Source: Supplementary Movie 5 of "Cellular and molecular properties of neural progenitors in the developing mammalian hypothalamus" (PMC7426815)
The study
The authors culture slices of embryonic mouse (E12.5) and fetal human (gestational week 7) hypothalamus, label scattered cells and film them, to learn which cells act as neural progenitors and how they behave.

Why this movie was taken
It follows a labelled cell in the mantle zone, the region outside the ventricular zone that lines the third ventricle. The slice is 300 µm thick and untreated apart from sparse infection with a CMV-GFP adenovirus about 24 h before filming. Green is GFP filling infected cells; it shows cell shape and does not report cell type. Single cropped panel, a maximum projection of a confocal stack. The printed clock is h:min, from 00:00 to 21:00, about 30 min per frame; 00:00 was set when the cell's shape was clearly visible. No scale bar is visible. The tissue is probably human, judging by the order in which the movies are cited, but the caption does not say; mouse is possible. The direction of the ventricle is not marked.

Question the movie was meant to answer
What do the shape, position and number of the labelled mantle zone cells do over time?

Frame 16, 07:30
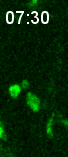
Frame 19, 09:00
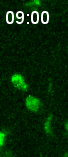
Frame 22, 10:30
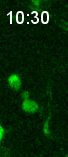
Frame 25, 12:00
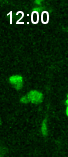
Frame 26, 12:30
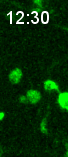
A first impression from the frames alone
A process-derived fragment seems to survive for about 14 hours and change position on its own. Seen: the knob stays compact from 07:00 to 21:00. It moves against the sister at 13:00-14:30, and at 18:30 comes back toward her before retreating by 19:00, while its GFP declines only slowly. Known: cytoplasts without a nucleus can survive and crawl for hours, whereas dead fragments in embryonic brain are usually cleared quickly. Inference: if it is a shed fragment, it would be a sealed and possibly motile cytoplast that escapes clearance even though a possible phagocyte passes nearby. It could instead be a small cell, or a swelling pulled by an undetected thread.

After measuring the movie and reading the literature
A possibly shed cell fragment lasting fourteen hours
When one human fetal brain progenitor divided in a cultured slice, a bead about 5 µm wide left from its upper process lost its visible neck, touched first one daughter and then the other, and stayed visible for 14 hours, though a thread too thin to see could still have held it.

The tests that would settle this could not be run: no nuclear or membrane label, no bleaching, no depth. The finding rests on one bead in one human division, and 3 of 18 gap measurements allow a bridge to a daughter.

What is seen is clear. A progenitor begins with a swelling on its upper process. It divides at about 04:00 without fully withdrawing that process, and a bead on a short neck rides on one daughter until 06:30. At 07:00 the neck is gone. The bead, about 5 µm wide (scale inferred from Fig. 2h), is then present in 29 of 29 frames to 21:00 (2 and the supplied montage). In projection it touches one daughter, then the other.

Is it free? On 7 of 7 usable lines the gap is dimmer than the mother's own thin processes (4-14 against 22-46 grey levels), and late gaps of 20-25 px are at background. But gaps at frames 21, 23 and 32 reach 16-28, and human radial glial fibres can thin at mitosis until only varicosities show. A hidden thread is the main rival.

Is it alive and moving itself? It loses 37-44% of its signal while the daughters lose 26%, so it dims faster, though it does not break up. Its median step, 2.2 µm, matches the daughters' 1.9 and 2.3 µm; only 3 of 28 steps exceed their largest. A neighbour barely moves during the out-and-back step at 18:00-19:00, but could not be tracked during the two largest steps, when a bright cell crosses the field. Much of the apparent passage beneath the daughters is a daughter moving past the bead. Active crawling is not shown.

I favour a retained process bead that pinched off and was pushed about (0.5), over a tethered swelling (0.28), a self-moving cytoplast (0.08) or debris (0.08). Escape from a phagocyte is unsupported, since that cell is unidentified.

Of five other movies opened, one (mouse Movie 4) has a smaller similar bead, judged by eye; two human movies lack it and two were not fair tests. The source paper prints the body unlabelled in Fig. 2h at 11:30, and neither the passages read nor Supplementary Fig. 2 comment on it. Shed process tips and long-lived nucleus-free vesicles are known. What is left as new is this single example of a mitotic process bead lasting 14 h in human hypothalamus slice, within limited searches.

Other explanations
(1) Swelling still joined by a hair-thin thread; 0.28. FOR: human radial glia fibres in mitosis become nearly invisible except for varicosities (PMC5290330); gaps at frames 21, 23, 32 not empty; returns towards B at 33-34 and 38. AGAINST: background-level gaps of 20-25 px at frames 39-43; meets both daughters.
(2) Self-moving cytoplast of the blebbisome type; 0.08. FOR: 3 of 28 steps above any daughter step; an out-and-back move at 37-39 not shared by the neighbour; long life. AGAINST: median step equals the daughters'; no blebbing, polarity or lasting direction; two of the three large steps fall where the neighbour could not be tracked.
(3) Dying debris or apoptotic body; 0.08. FOR: round, small, dims faster than daughters, daughters round and without processes, cultured slice. AGAINST: GFP kept 14 h, no fragmentation, mother completes division.
(4) Separate small or out-of-focus cell; 0.06. AGAINST: necked continuity with daughter A before frame 15, width 5 against 11 µm.
Rejected: midbody remnant (bead precedes cytokinesis and lies at the process end); display artefact (29 of 29 frames).

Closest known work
Nearest, PMC12540046 (opened; commentary on blebbisomes): nucleus-free motile vesicles shed by normal and cancer cells, mean about 10 µm, active up to 72 h in vitro. Same: large, apparently free, long-lived body. Differs: bleb origin in cultured cells, shown motile; here a process remnant in human brain slice with separation and motility unproven.
PMC5290330 (opened): human fetal forebrain slices; NE cells retract basal processes, RG fibres thin to varicosities at mitosis. Same: GFP slices, swellings around mitosis. Differs: no detached lasting fragment in passages read.
PMC5653239 (opened): apical abscission sheds a particle in chick neural tube. Same: neural cell pinching off a process tip. Differs: newborn neurons at the ventricle, not a 5 µm body followed 14 h.
PMC12341899 (opened): enucleated amoebae migrate; general precedent.
PMC9270958: not opened, search result only.
Left as new: one example of a mitotic process bead in human hypothalamus slice that stays 14 h beside the daughters.

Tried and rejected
Local tissue drift as the whole cause (neighbour moves too little where trackable; not tested at frames 26-30). Repeated frames (all consecutive frames differ). A visible tether: not seen on 7 of 7 usable lines, but not excluded at frames 21, 23, 32. Co-movement with one daughter (weak correlations). First centroid tracking was pulled onto daughters in touching frames and replaced by eye-set seeds. The mean-line test at frames 38-40 was spoiled by the other daughter or the background region, so only a check gap values are used there. Escape from a phagocyte: the bright passing cell has no identity marker and was not seen to contact the bead; no claim made.

